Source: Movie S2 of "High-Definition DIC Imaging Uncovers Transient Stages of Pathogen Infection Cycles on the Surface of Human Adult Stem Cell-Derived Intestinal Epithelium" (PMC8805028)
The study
The authors grow human jejunal epithelial cells, derived from adult stem cell enteroids, as confluent layers on transparent alumina membranes in a custom imaging chamber. They film live microbes on the apical surface by differential interference contrast (DIC) microscopy, without needing fluorescent labels.

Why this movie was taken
To film Giardia intestinalis trophozoites (isolate WB; Fig. 2 uses an mNeonGreen line, but no fluorescence is shown here) added to a differentiated epithelial layer. Trophozoites have four pairs of flagella and a ventral adhesive disk. Two stacked panels show the same field and time. Top, DIC: epithelial surface and parasites. Bottom, TM: the same images after temporal median filtering, in which the median of the whole stack is subtracted from each frame to suppress what stays still; grey levels are not a marker signal. Upright microscope, 60× water-dipping objective, 37°C. Real time, printed clock 0.000 to 3.999 s, 130 frames (about 31 ms apart). Scale bar 10 µm.

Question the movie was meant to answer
How do individual trophozoites and their flagella behave at the epithelial surface, and what can each image type resolve?

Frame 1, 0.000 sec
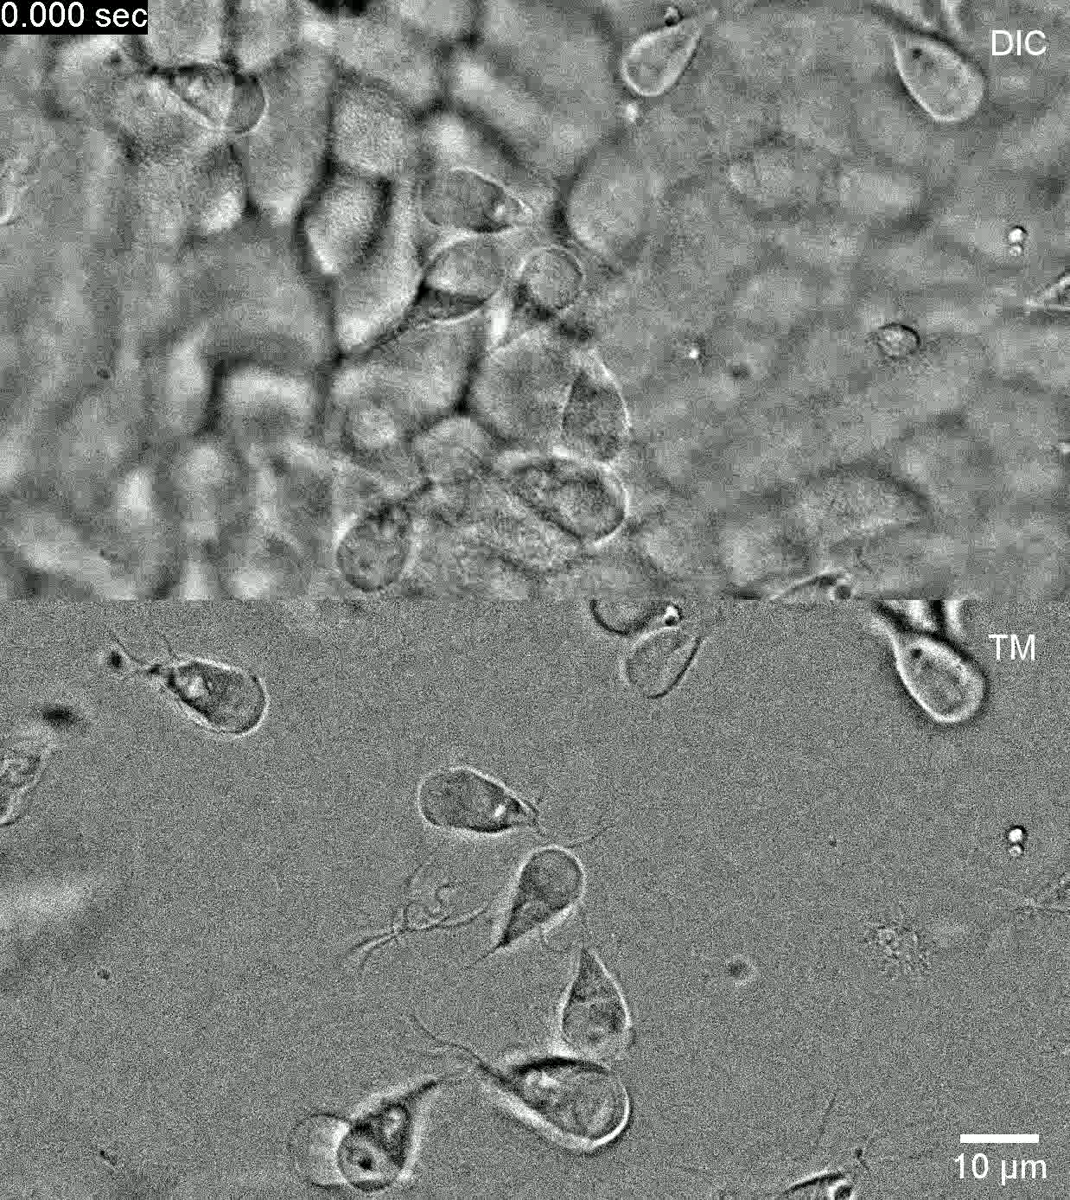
Giardia trophozoites are colonising the apical surface of a human jejunal epithelium. In the gut they live in the lumen and against the brush border without normally invading. Four pairs of flagella drive swimming, and the ventral disk, a microtubule-based cup, holds the cell against the surface so that flow does not carry it away. The host layer is a sheet of polarised cells sealed by junctions; some meet here in a clear mosaic of polygonal outlines, while others blur because the layer is uneven in height. The movie probes how single parasites divide their time between swimming and holding on, and how their flagella beat, within four seconds.

At the start, roughly ten trophozoites, most about 10–15 µm long, lie over the layer, many showing the typical teardrop shape with a broad anterior and tapered tail. One parasite near the centre is plain in DIC, yet its body is missing after median subtraction while its wavy flagella remain. Its body therefore holds position for most of the film, probably attached by the disk, as its flagella keep moving. Neighbours whose bodies survive subtraction must shift, turn or leave at some point, though a single frame cannot say which. Thin flagella hard to follow against the epithelial texture stand out once it is removed.

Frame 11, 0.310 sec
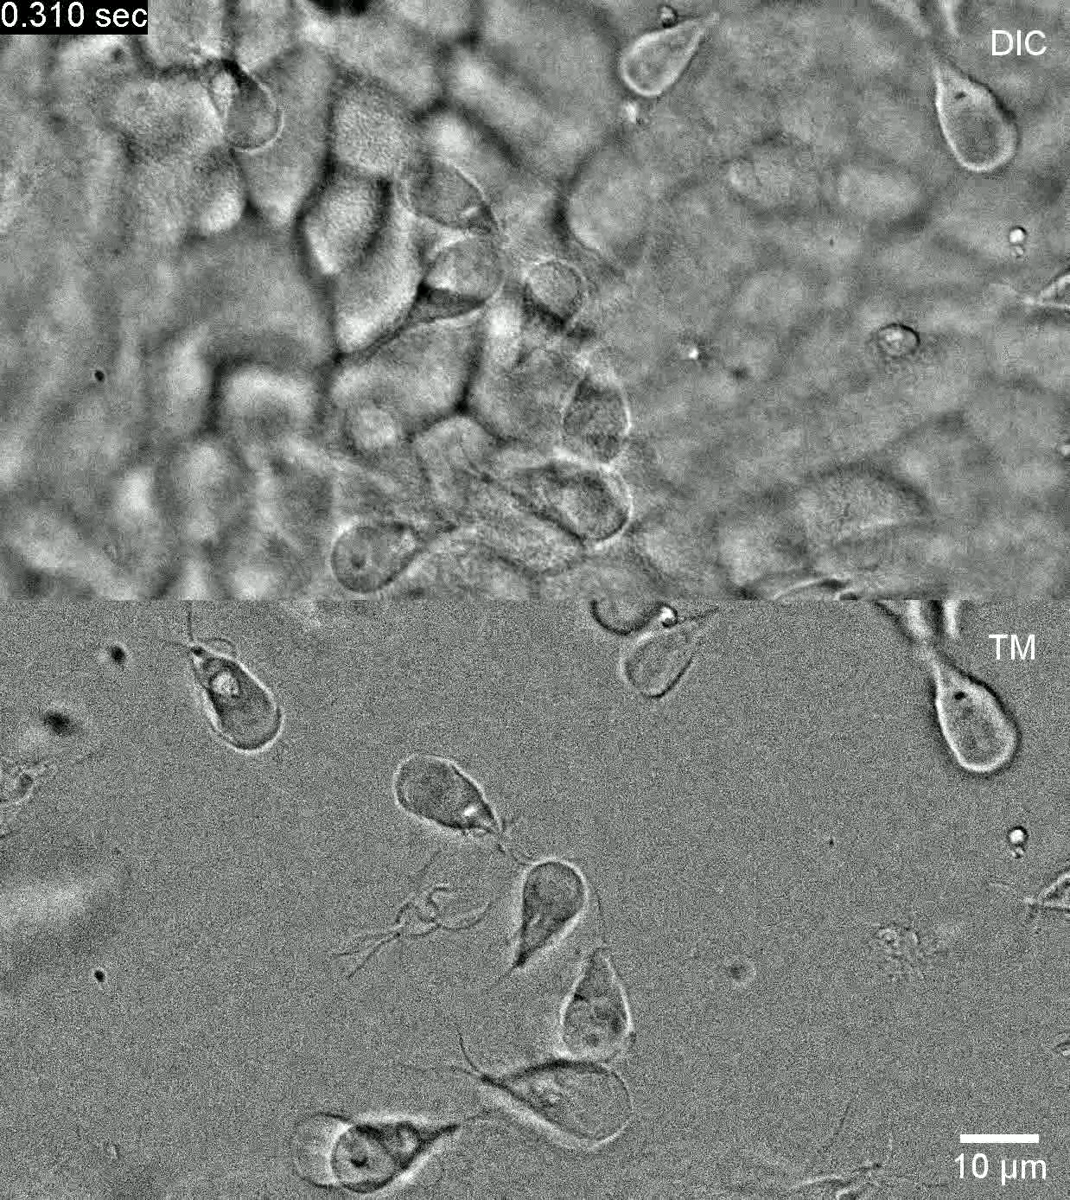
The trophozoites are already splitting into two behaviours, swimming and holding on. The fastest, at the upper edge over the flatter epithelium, glides broad end first for about 7–8 µm, roughly 25 µm/s, with its tapered tail trailing. A parasite in the central group also advances anterior-first, by about 3 µm, while turning. One at the opposite upper edge combines both: its tail swings through some 30° while its body advances a similar 3 µm, mostly late. The parasite below the central group swings its tail as far but travels only 1–2 µm. Other work assigns forward movement to the ventral flagella, rotation to the anterior pair and tail flexion to the caudal pair (PMC3150270); which of these turns the cells here is not resolved.

The central parasite stays put while its flagella change shape between frames, supporting disk attachment: beating persists without displacing the body. The lowest central neighbour fades after subtraction as it approaches the pose it holds for much of the film, so its fading is not a loss of material. The epithelial mosaic does not visibly respond.

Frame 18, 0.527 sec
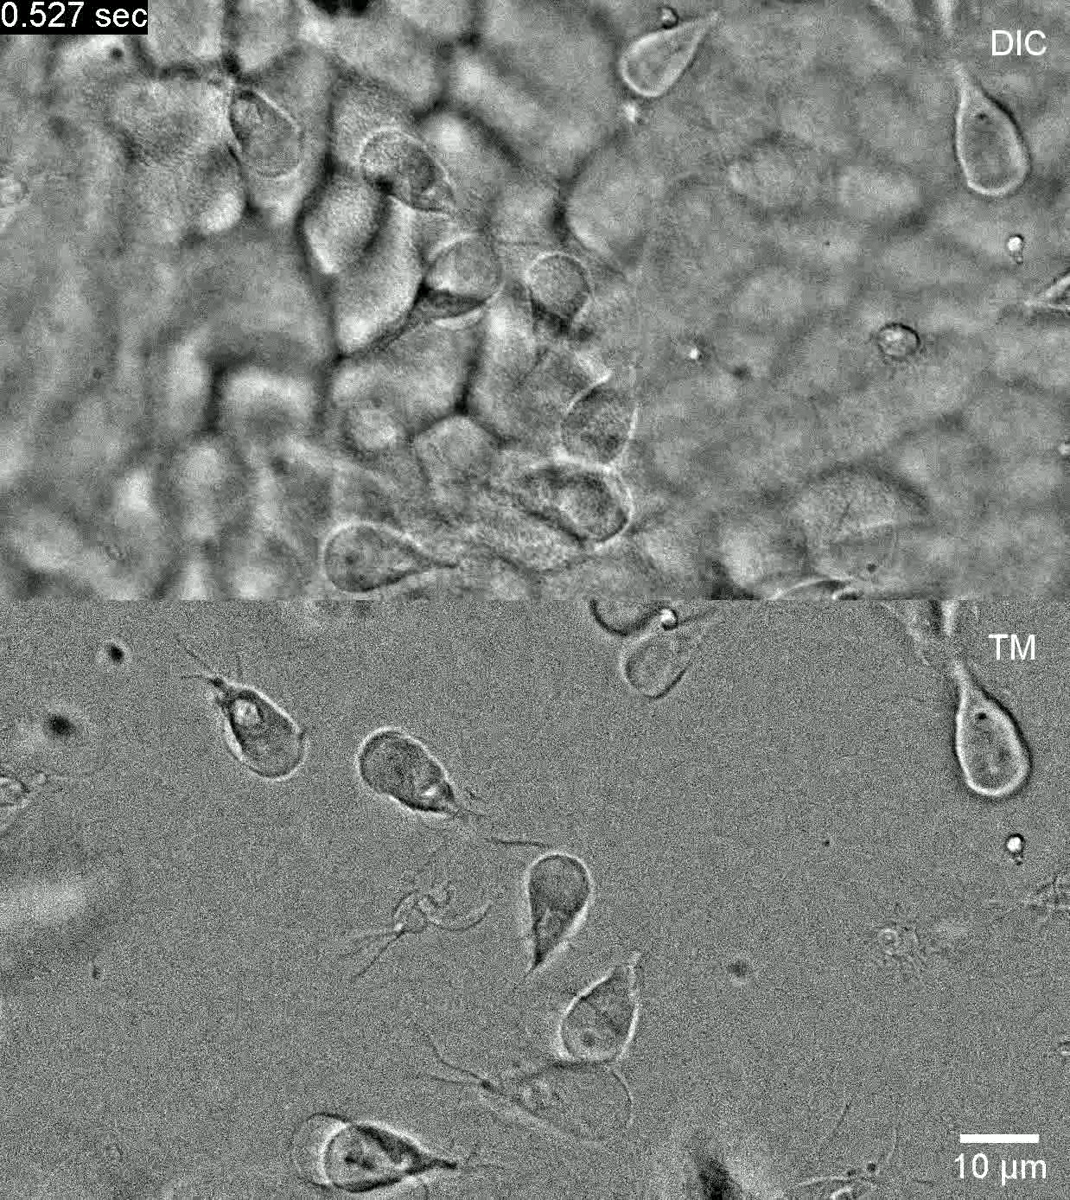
The trophozoites prove able to change behaviour within a fraction of a second, so swimming and pivoting are not fixed classes. The cell beside the mosaic's upper edge, which had mixed tail-swinging with slow advance, now travels about 4–5 µm broad end first, near 20 µm/s, without turning. The upper cell of the central group swims away from its neighbours at a similar or slightly higher speed, leaving a long, wavy flagellum between its tail and the next cell. It is probably one of the swimmer's trailing flagella, although the neighbour could own it. The previous fastest swimmer slows to about 17 µm/s.

Below, one cell of the central group pivots about its broad end while its tail sweeps about 4 µm, and the lowest parasite swings its tail while its broad end creeps about 1 µm. Partial disk contact could provide the pivot, but no attachment is resolved. The stationary parasite keeps reshaping its flagella between frames without shifting its body, so its flagellar work still does not become travel.

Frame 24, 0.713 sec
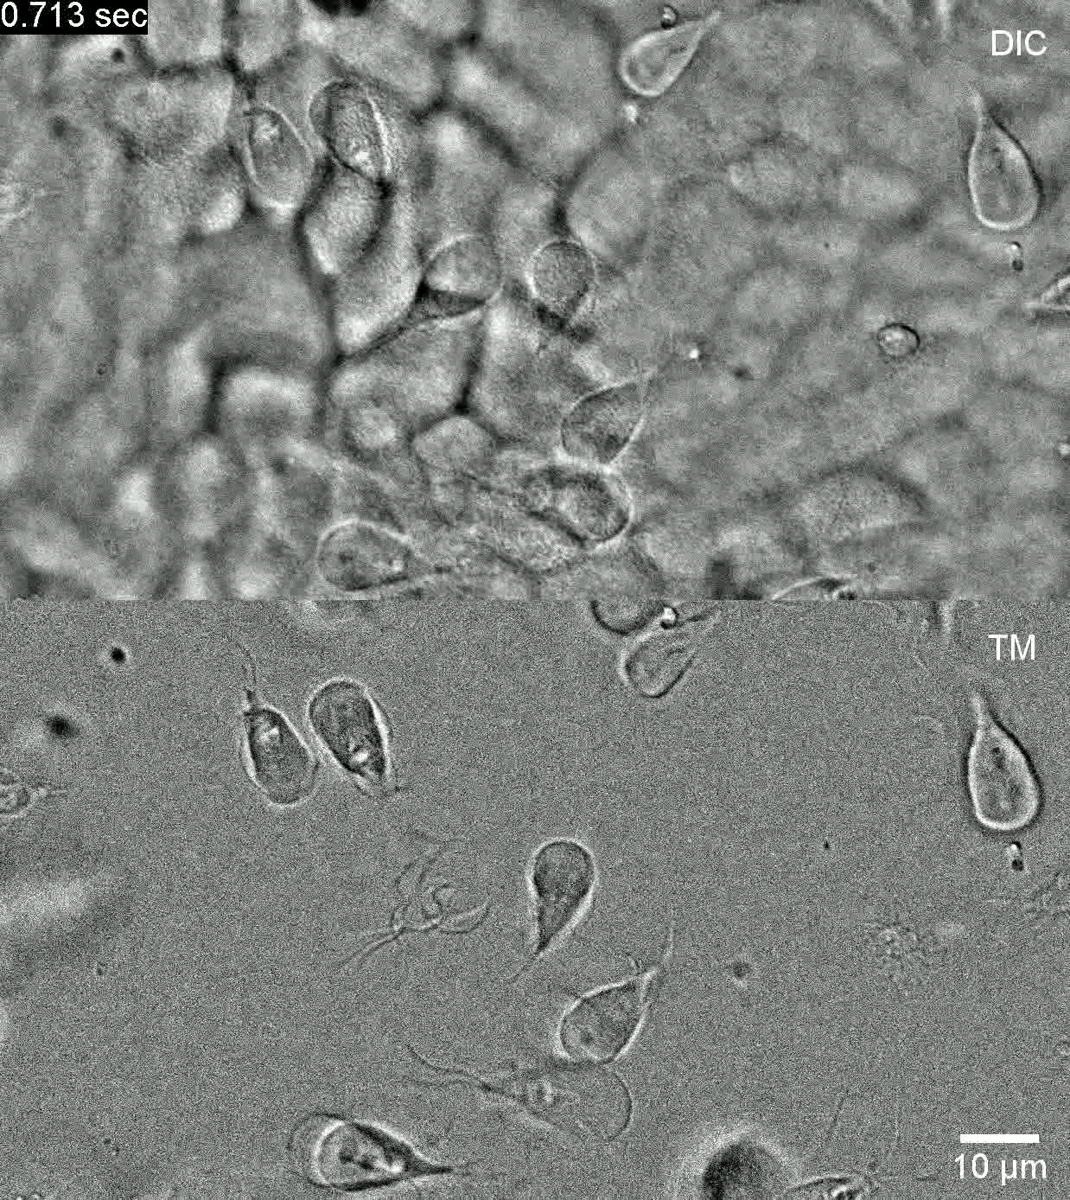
The trophozoite that left the central group speeds up and turns, so thrust and steering act together in a free swimmer. It moves broad end first by about 8–9 µm, near 45 µm/s and at least twice the earlier swimming speeds, while rotating roughly 25–30° until it lies alongside its upper neighbour, head to tail. The long wavy flagellum keeps following it and pulls clear of the cell behind, which supports the earlier guess that it belongs to the swimmer. The neighbour also advances, about 3–4 µm in the opposite sense. The turn might be active steering or hydrodynamic interaction between the two; contact is not resolved.

The swimmer over the flatter epithelium regains over 20 µm/s, so its slowing was temporary. In the central group, one trophozoite creeps forward by only 1–2 µm, and the pivoting one swings its tail further with its broad end nearly fixed. The stationary cell's flagella still change shape without moving its body, which fits continued disk attachment.

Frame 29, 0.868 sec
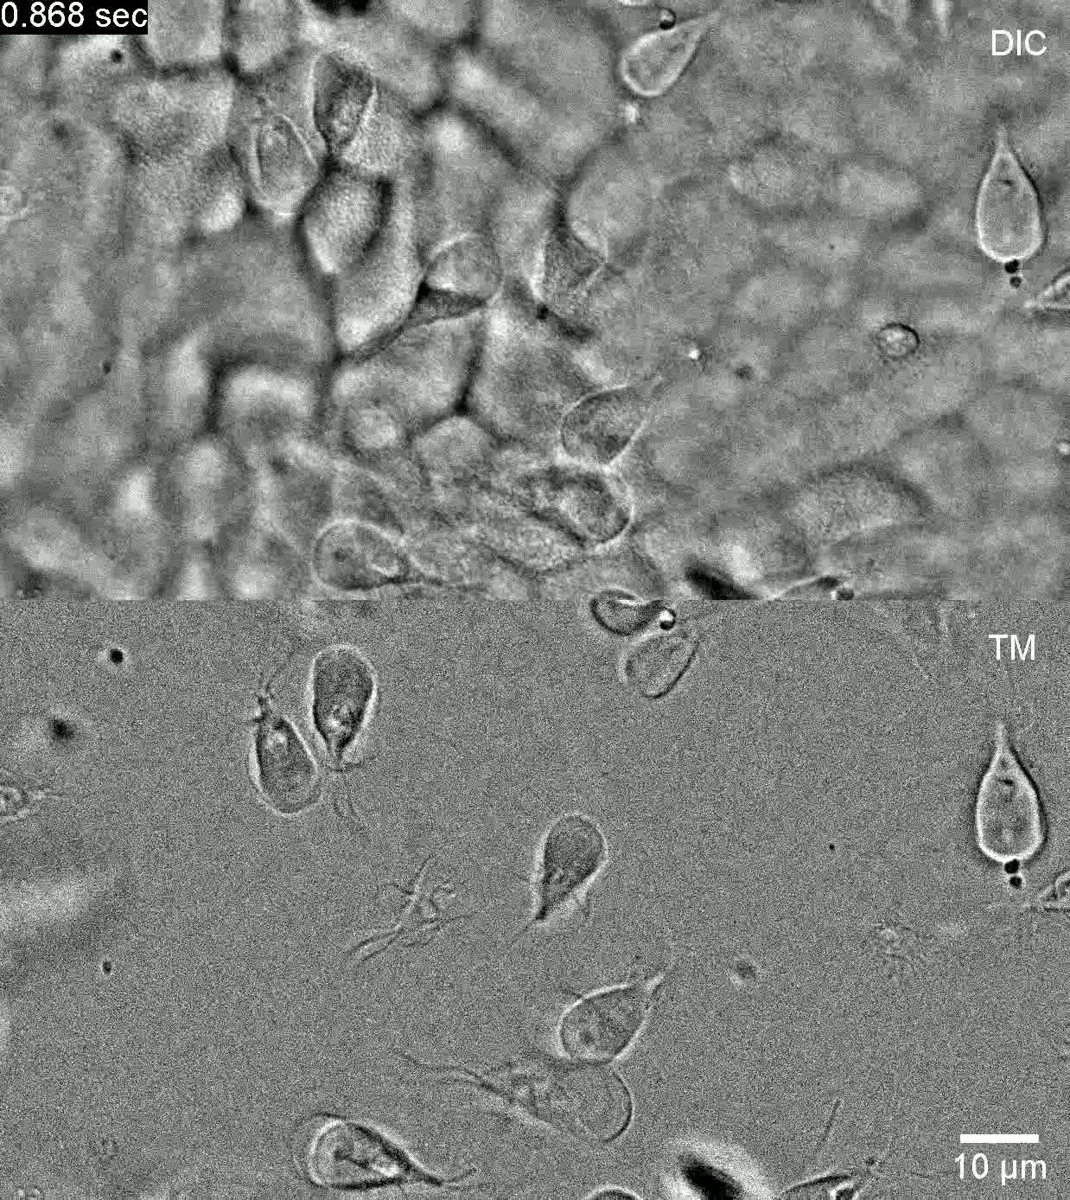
The trophozoites keep trading speed and direction with one another, as expected if each cell controls its own flagella. The free swimmer beside its upper neighbour slows to about 25 µm/s but turns another 20–25°, so turning does not depend on top speed. Several flagella now trail from its tail, and the neighbour barely advances. The central trophozoite that was only creeping now swims 3–4 µm broad end first, over 20 µm/s, a change probably of flagellar drive or weak surface contact.

The swimmer over the flatter epithelium travels about 4 µm as its axis straightens, and its broad end closes on small particles that shift ahead, by contact or displaced fluid. At the lower edge, a defocused body changes from rounded to narrow within about 0.1 s; it is probably a flattened trophozoite rolling edge-on above the layer, though its identity is uncertain. The stationary cell's flagella rearrange without displacing its body, still consistent with disk attachment.

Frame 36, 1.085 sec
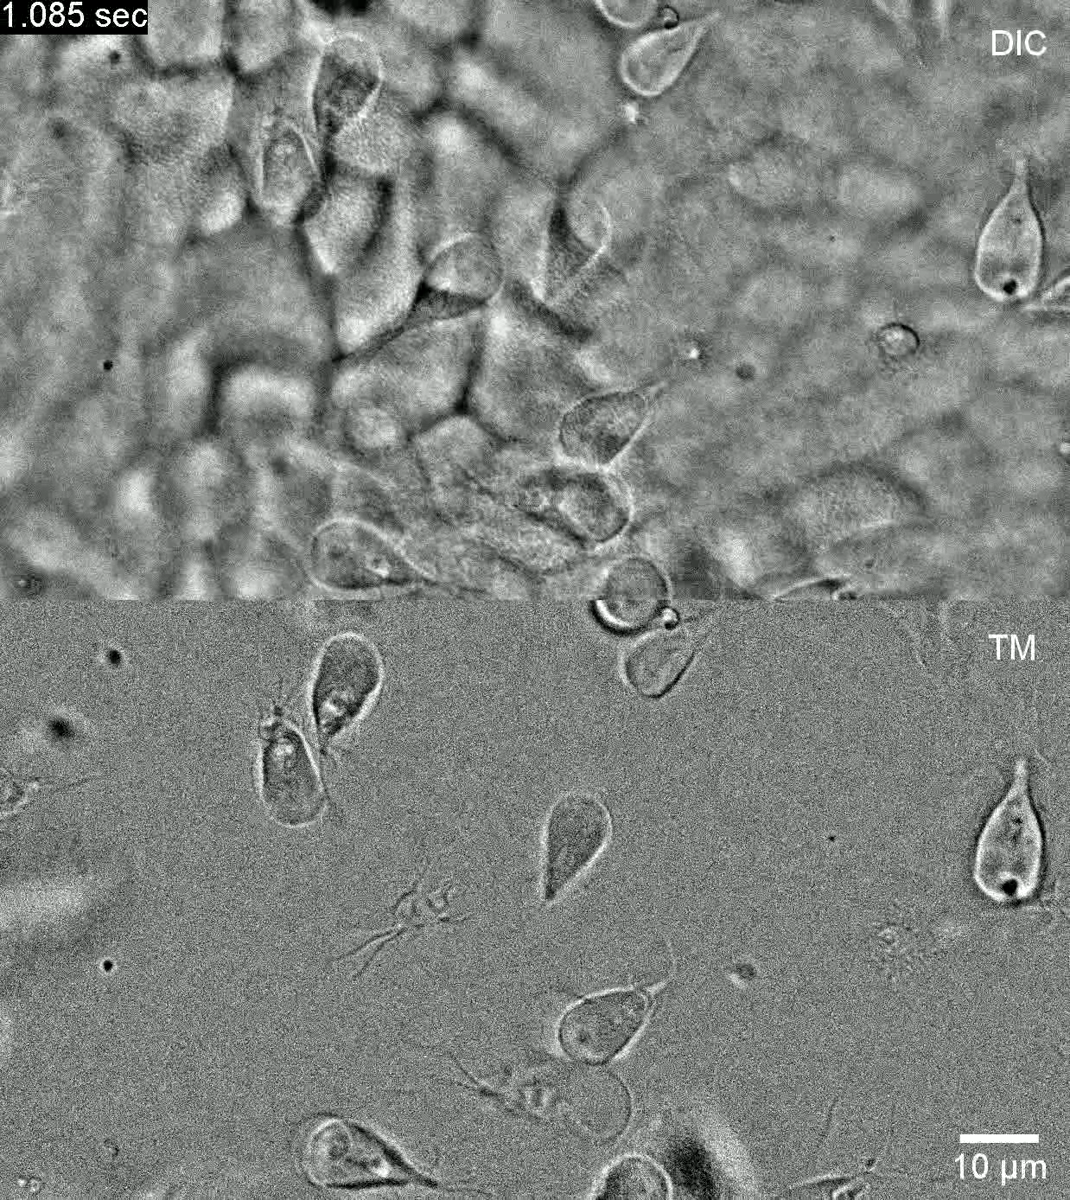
The trophozoites keep shifting their effort between travel and holding. The antiparallel pair slows to about 7 µm/s, each cell edging about 1.5 µm past the other, and the central swimmer halves its pace to about 13 µm/s, through weaker flagellar thrust or more drag near the surface. The swimmer over the flatter epithelium instead holds 20–25 µm/s while its tail bends. Its broad end overtakes the small particles ahead, now overlapping its outline, so it passes over or under them, or collects them, more than it pushes them.

Two further trophozoites enter rounded end first: one at the lower edge at 20–25 µm/s, and one beside the upper-edge parasite, which advances about 3 µm into view at roughly 13 µm/s, possibly approaching a place to hold.

The defocused body nearby turns from narrow and dark to broad and faint within about 0.1 s, then narrows again. These reversals strengthen the rolling interpretation, although drift through focus could contribute; rotational movements are described for swimming Giardia (PMC3150270). The attached cell's flagella rearrange again without moving it, while the lower central neighbour, nearly invisible after subtraction except for its flagella, settles into its long-held pose.

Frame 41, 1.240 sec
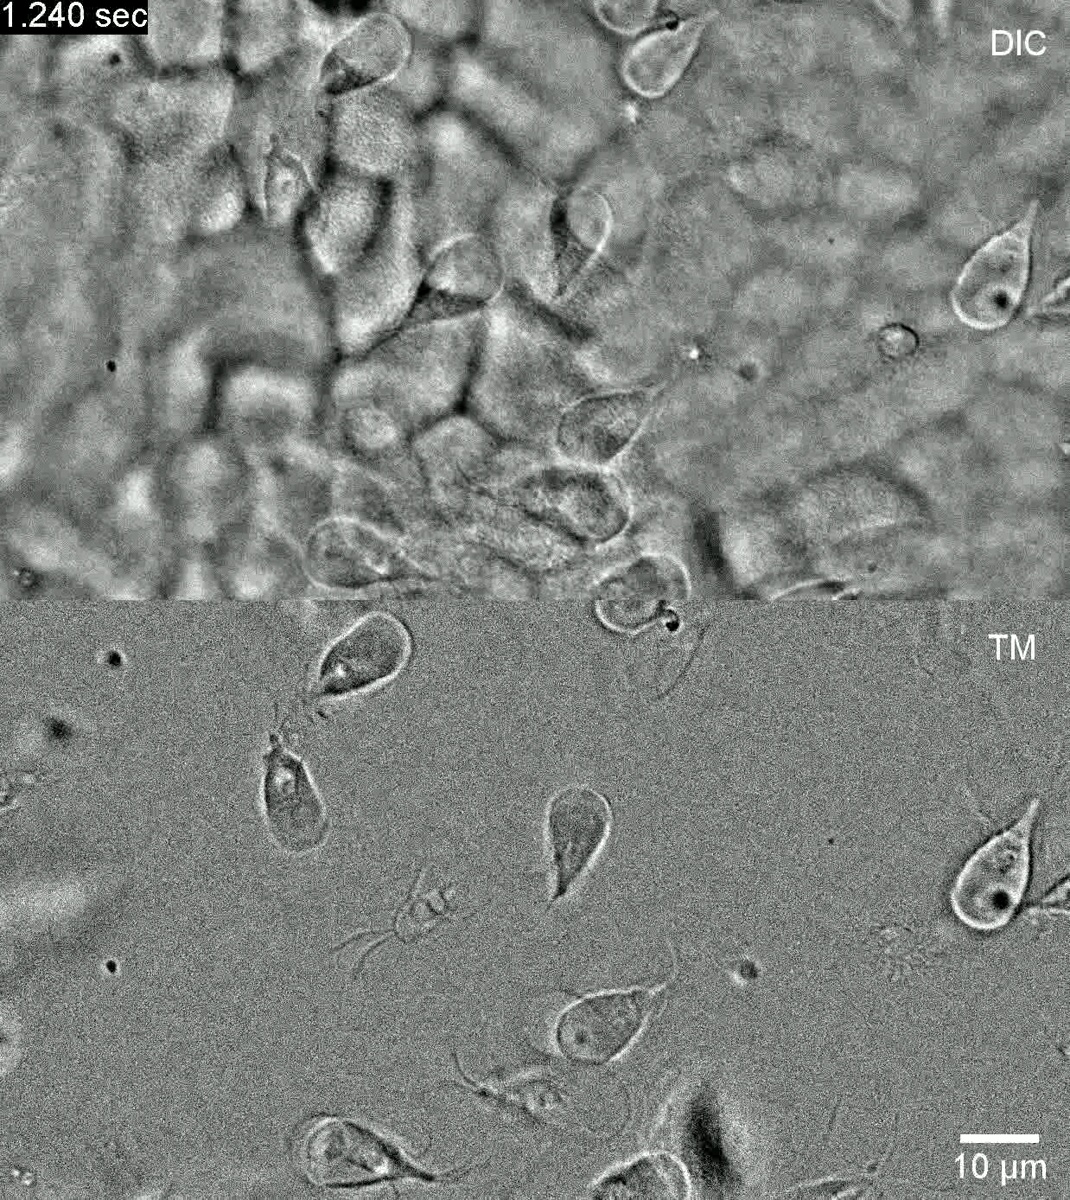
The antiparallel trophozoites break apart, so their slowdown was a pause rather than a lasting association. Each leaves broad end first, covering 3.5–4 µm at roughly 21–25 µm/s, and the upper one also turns about 35°, leaving them almost tail to tail with flagella in the gap. Renewed flagellar drive probably separates them, perhaps helped by lost contact or hydrodynamic coupling.

Their neighbours diverge again. The central swimmer almost stops, by weaker thrust or surface grip. The trophozoite that entered beside the upper-edge parasite slows to about 6 µm/s as its broad end comes alongside it, consistent with skimming toward attachment. The upper-edge parasite itself fades after subtraction, except for its flagella, while its body persists in DIC: its tail has come into its usual pose over a broad end that has stayed fixed. The swimmer over the flatter epithelium turns about 15° and overtakes the dark particle, which shifts only about half as far, favouring passage over or under it.

In the attached cell, the mid-body flagella change most between frames, while the tailward ones stay straighter. The defocused body narrows again, consistent with continued rolling.

